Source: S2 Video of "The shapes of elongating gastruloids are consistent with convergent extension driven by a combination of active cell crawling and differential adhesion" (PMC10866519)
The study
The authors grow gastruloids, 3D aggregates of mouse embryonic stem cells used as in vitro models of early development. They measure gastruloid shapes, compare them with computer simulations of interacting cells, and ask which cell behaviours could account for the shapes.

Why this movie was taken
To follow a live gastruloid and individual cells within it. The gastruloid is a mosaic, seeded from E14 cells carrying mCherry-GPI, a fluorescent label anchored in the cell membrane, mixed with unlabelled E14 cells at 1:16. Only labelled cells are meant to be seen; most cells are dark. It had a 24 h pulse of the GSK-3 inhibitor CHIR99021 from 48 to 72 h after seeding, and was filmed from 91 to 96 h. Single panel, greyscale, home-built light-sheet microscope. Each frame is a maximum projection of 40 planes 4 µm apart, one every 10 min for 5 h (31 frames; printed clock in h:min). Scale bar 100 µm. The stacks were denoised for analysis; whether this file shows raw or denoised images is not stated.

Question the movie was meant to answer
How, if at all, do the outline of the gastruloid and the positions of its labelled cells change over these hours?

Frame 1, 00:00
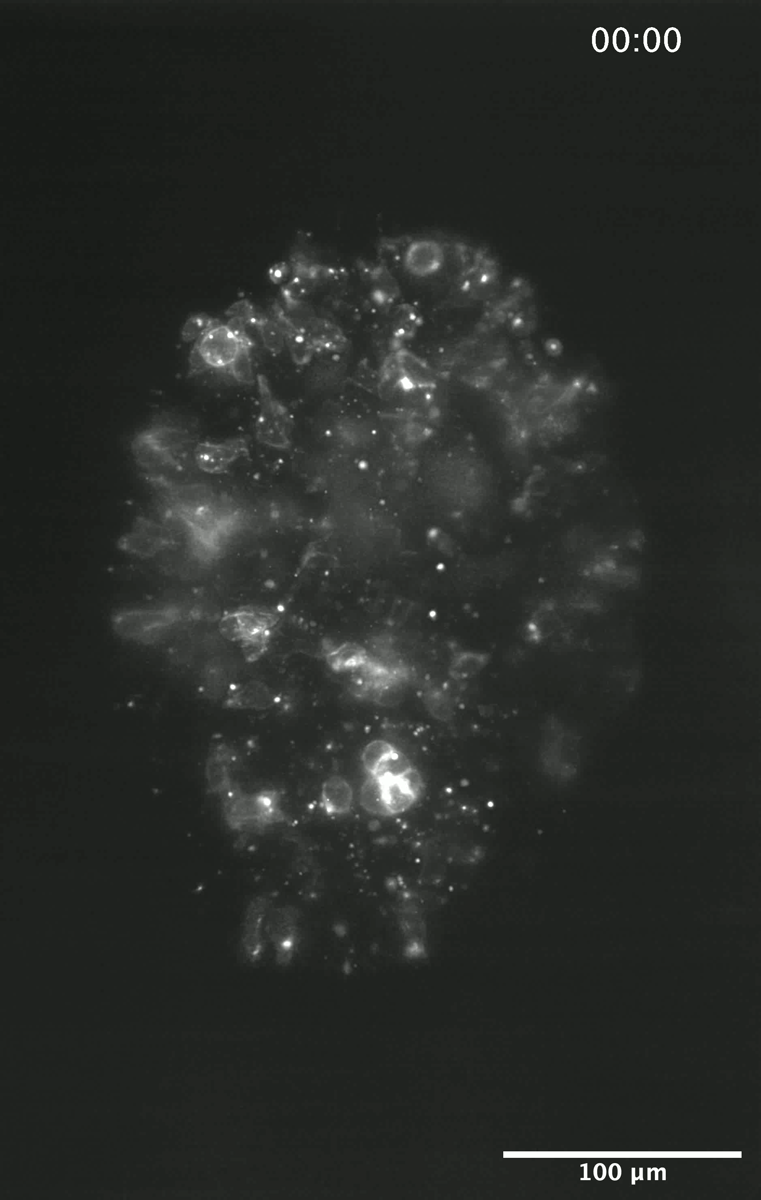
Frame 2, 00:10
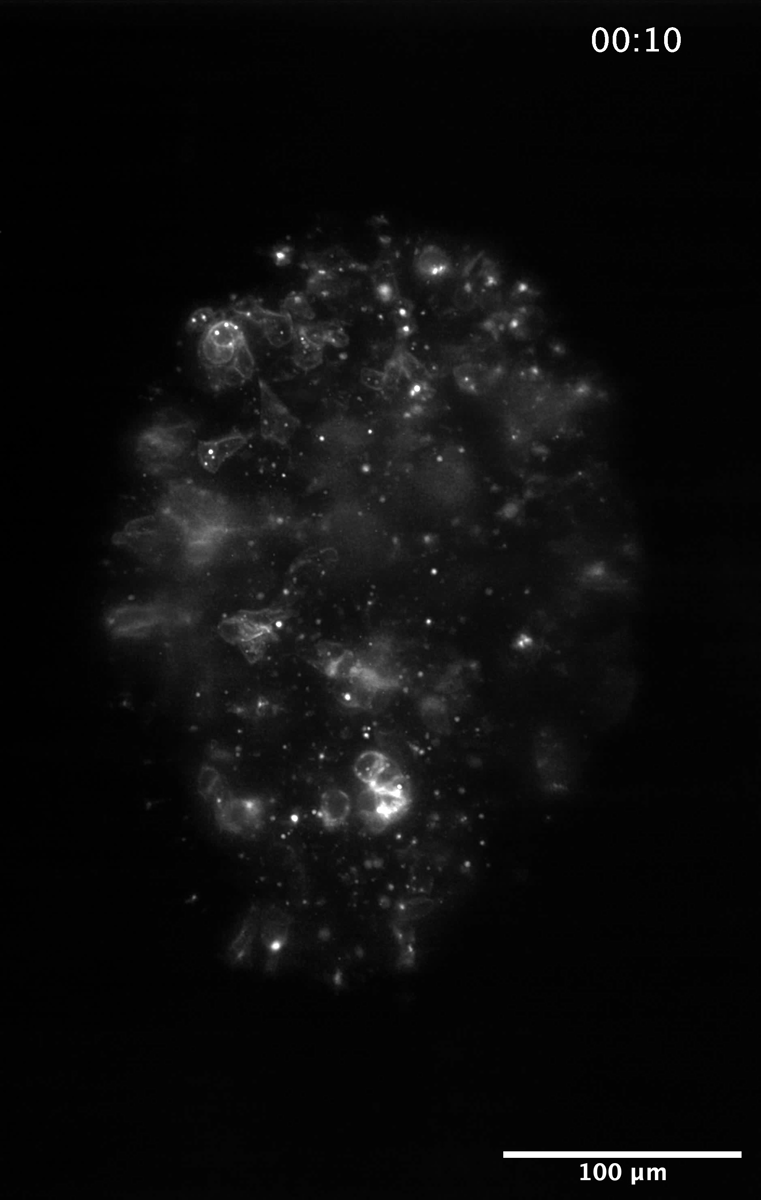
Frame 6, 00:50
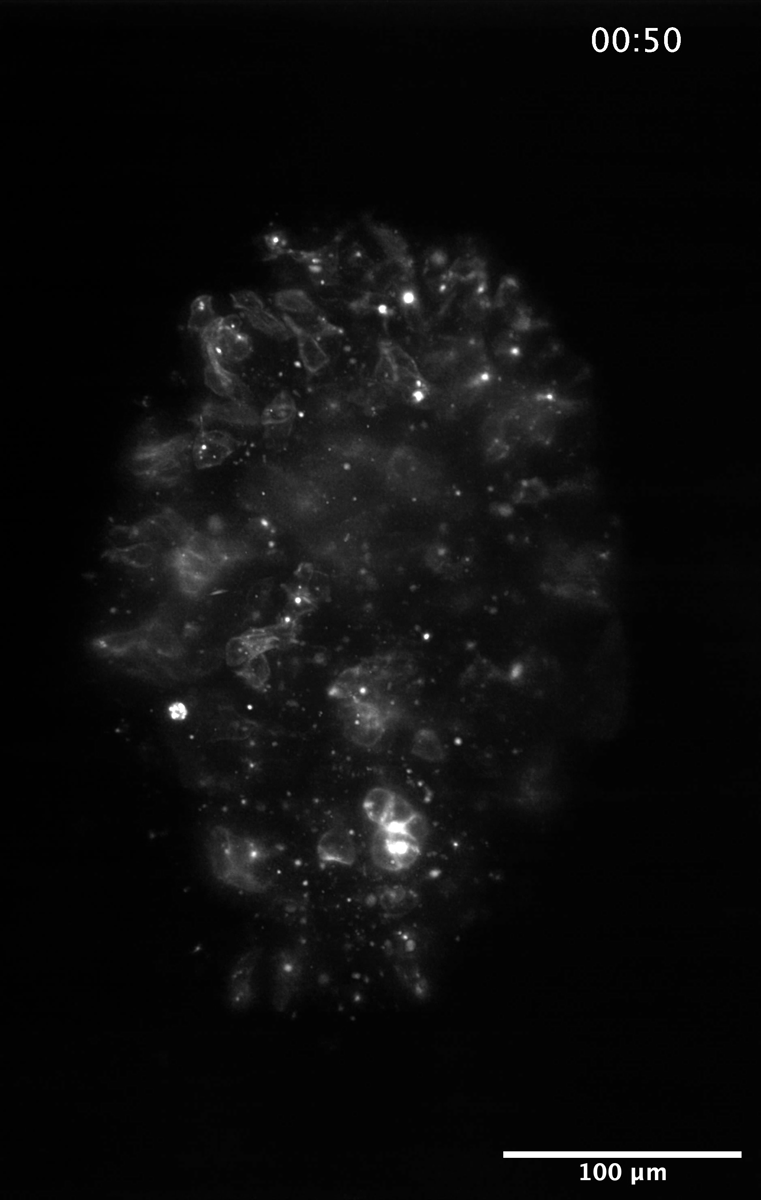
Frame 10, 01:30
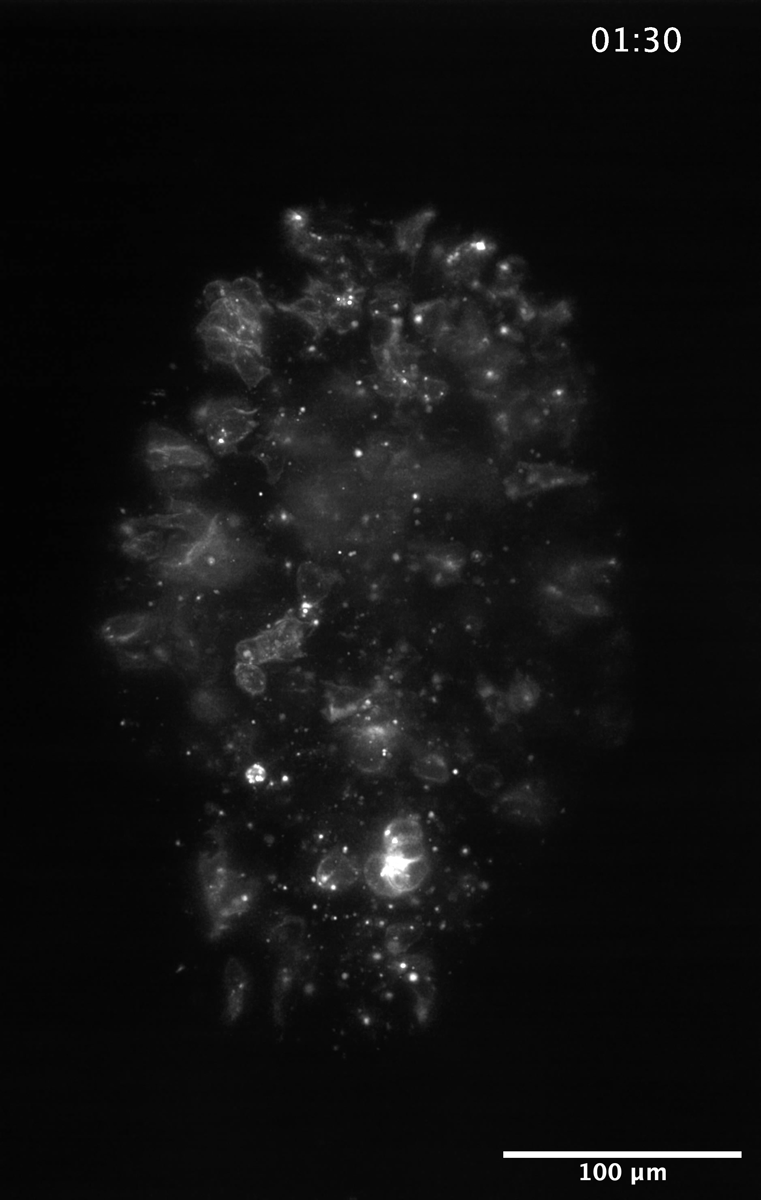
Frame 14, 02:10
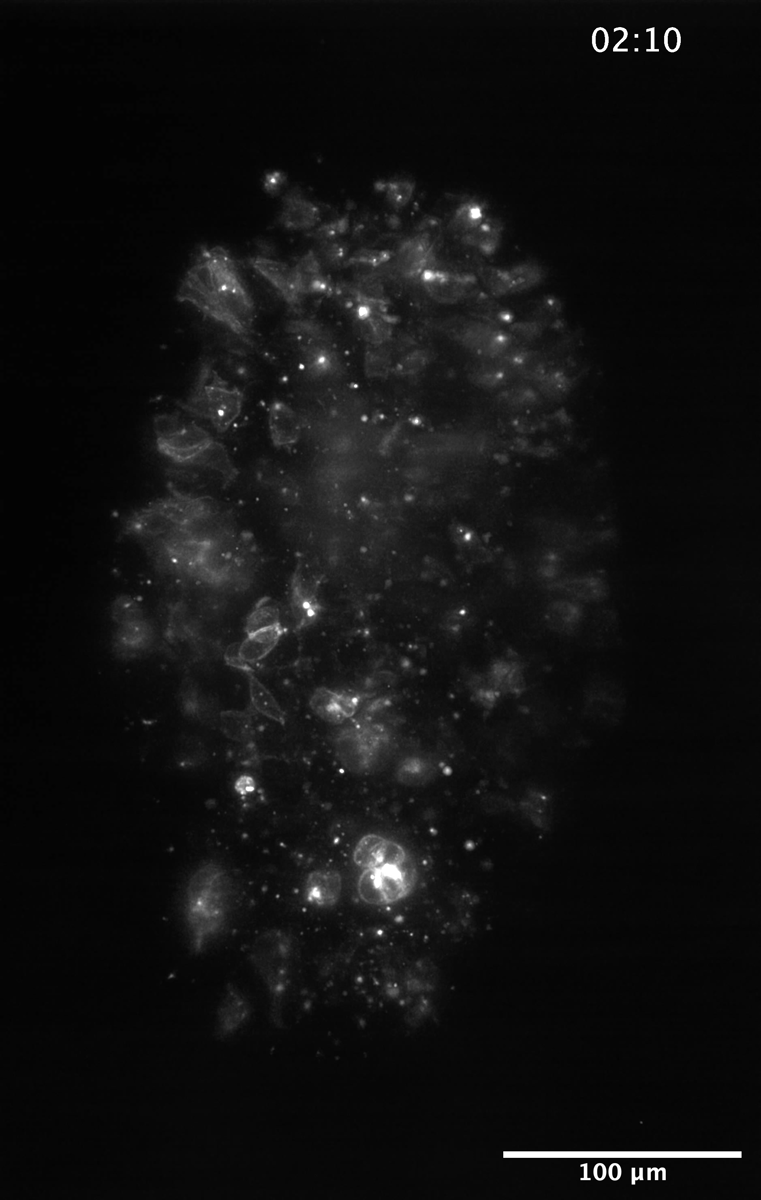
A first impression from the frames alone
Length rises by about a third with little narrowing, while the tip broadens. Seen: length goes from about 310 to 420 µm, greatest width falls only about 5–10%, and the tip widens from about 95 to 125 µm, becoming blunter. Known: convergent extension normally pairs lengthening with narrowing, and growth alone would act in all directions. Inference: the missing convergence may lie in depth (flattening), or growth may be channelled along the axis, or core material may be filling the tip. The difference from a tapering simulated shape makes this a useful constraint on models.

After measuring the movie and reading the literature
Gastruloid lengthens and thins as a solid should
In the one gastruloid filmed, five hours of growth in length by about a third come with about an eighth less width, as expected of a solid of nearly constant volume, while the blunt end is carried outward without clearly lengthening or narrowing.

What cannot be tested comes first. There is one filmed gastruloid, in projection, with no depth, no growth block and no repeat. Causes are therefore inferred.

The gastruloid gets longer, from about 330 to 436 µm, in 3 of 3 segmentations. It also gets thinner by 10-15%, more than the first reader judged. In a flat sheet, a third more length would need about a quarter less width. In a solid that narrows equally in both transverse directions, constant volume needs only 12-13%. The volume of revolution changes by 2-6%, and the authors' own 3D crawling simulation shows the same pairing, +34% and -13%. Two results pull the other way: a loose convex hull narrows only 6.5%, and the paper's outline 8% for 52% lengthening. Those would allow 20-29% growth, plausible since labelled cells divide. Either way no hidden flattening is required, though it is not excluded.

The tip broadening is weaker than claimed. Width grows clearly at 1 of 6 levels, 40 µm from the end, and falls at 70-110 µm. It is largely a step as a shoulder made by a few labelled cells enters the sampling line, and it reverses for a while. A display change is not the cause.

Tracking the image texture gives a firmer picture. The neck behind the tip roughly doubles in length, with extension in 28 of 29 intervals, and the body extends in 29 of 29. The last 110 µm shows no detectable extension (14-15 of 29), although the same measurement recovers a uniform imposed strain there. The tip does not narrow: its transverse strain is +0.14 to +0.19 with 10-min steps but only +0.07, 8 of 14, with 20-min steps, so real spreading is unresolved. Two pairs of tip cells move apart, in agreement with the paper's plotted tracks. Cells rolling around the tip could do the same. The opposite end could not be measured reliably.

As a constraint on models this is modest. The tapering 3D simulation is a single run at high pulling force. The optimised 2D simulations, like many fixed gastruloids, have blunt ends.

The paper already reports the length, width and area changes, and notes that cells in the outer quarters move by equal amounts, close to an end that is carried along. Another study makes the same point that elongation raises projected area at fixed volume. What is left is a regional strain profile for one gastruloid.

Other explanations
1. Flattening in depth: untested, not required by the numbers. About 0.1.
2. Growth channelled along the axis: some labelled cells divide and area rises, but Ki-67 is not localised and other gastruloids elongate under near-complete growth arrest. As main driver about 0.15; as contributor likely, and favoured by the looser outlines.
3. Changing pitch: tilt alone would not reduce width by 10-15% nor give uneven axial strain. As main cause below 0.05; small contribution not excluded.
4. Core material filling the tip: would give sideways spread, but that spread drops to +0.07 (8 of 14) with 20-min steps, and no z data exist. About 0.15 for the tip.
5. Sparse-label sampling or cells rolling around the tip: the 40 µm signal appears at 1 of 6 levels, steps and reverses. About 0.6 for most of the tip number.
6. Display step: tested and rejected.
7. Block-matching edge bias at the tip: tested and rejected with uniform and zero-strain controls; it does disqualify the opposite cap.

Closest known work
PMC10866519 (source, opened): same movie; reports the length, width and area changes and equal movement of outer-quarter cells. What is left: the constant-volume check, the regional strain numbers and the tip-width profile.
PMC13756060 (opened, passages): gastruloids elongate under growth arrest, and it notes that an elongated shape has larger projected area at the same volume. Same geometric point; no tip or strain measurement in the parts read.
PMC13752376 (opened, opening pages): free-floating gastruloids form one axis, presumably by cell-cell interactions; no matching measurement in the parts read.
PMC5702072 and PMC7612712: search results only, not opened.

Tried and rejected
Display step as cause of tip widening. Tip bending (local axis). Threshold dependence. Tilt alone. Edge bias at the tip (controls). Withdrawn after checking: a near-rigid opposite cap (estimates -0.26 to +0.24, control fails there); a firm 16% sideways spread of the tip (falls to +0.07 at 20-min steps); a general contrast with the paper's models (2D simulations have blunt ends). The zero-strain control shows a small positive transverse bias of about 0.003 in total, negligible here. Tracking of cell 14 slipped. Two runs returned nothing and were rerun.

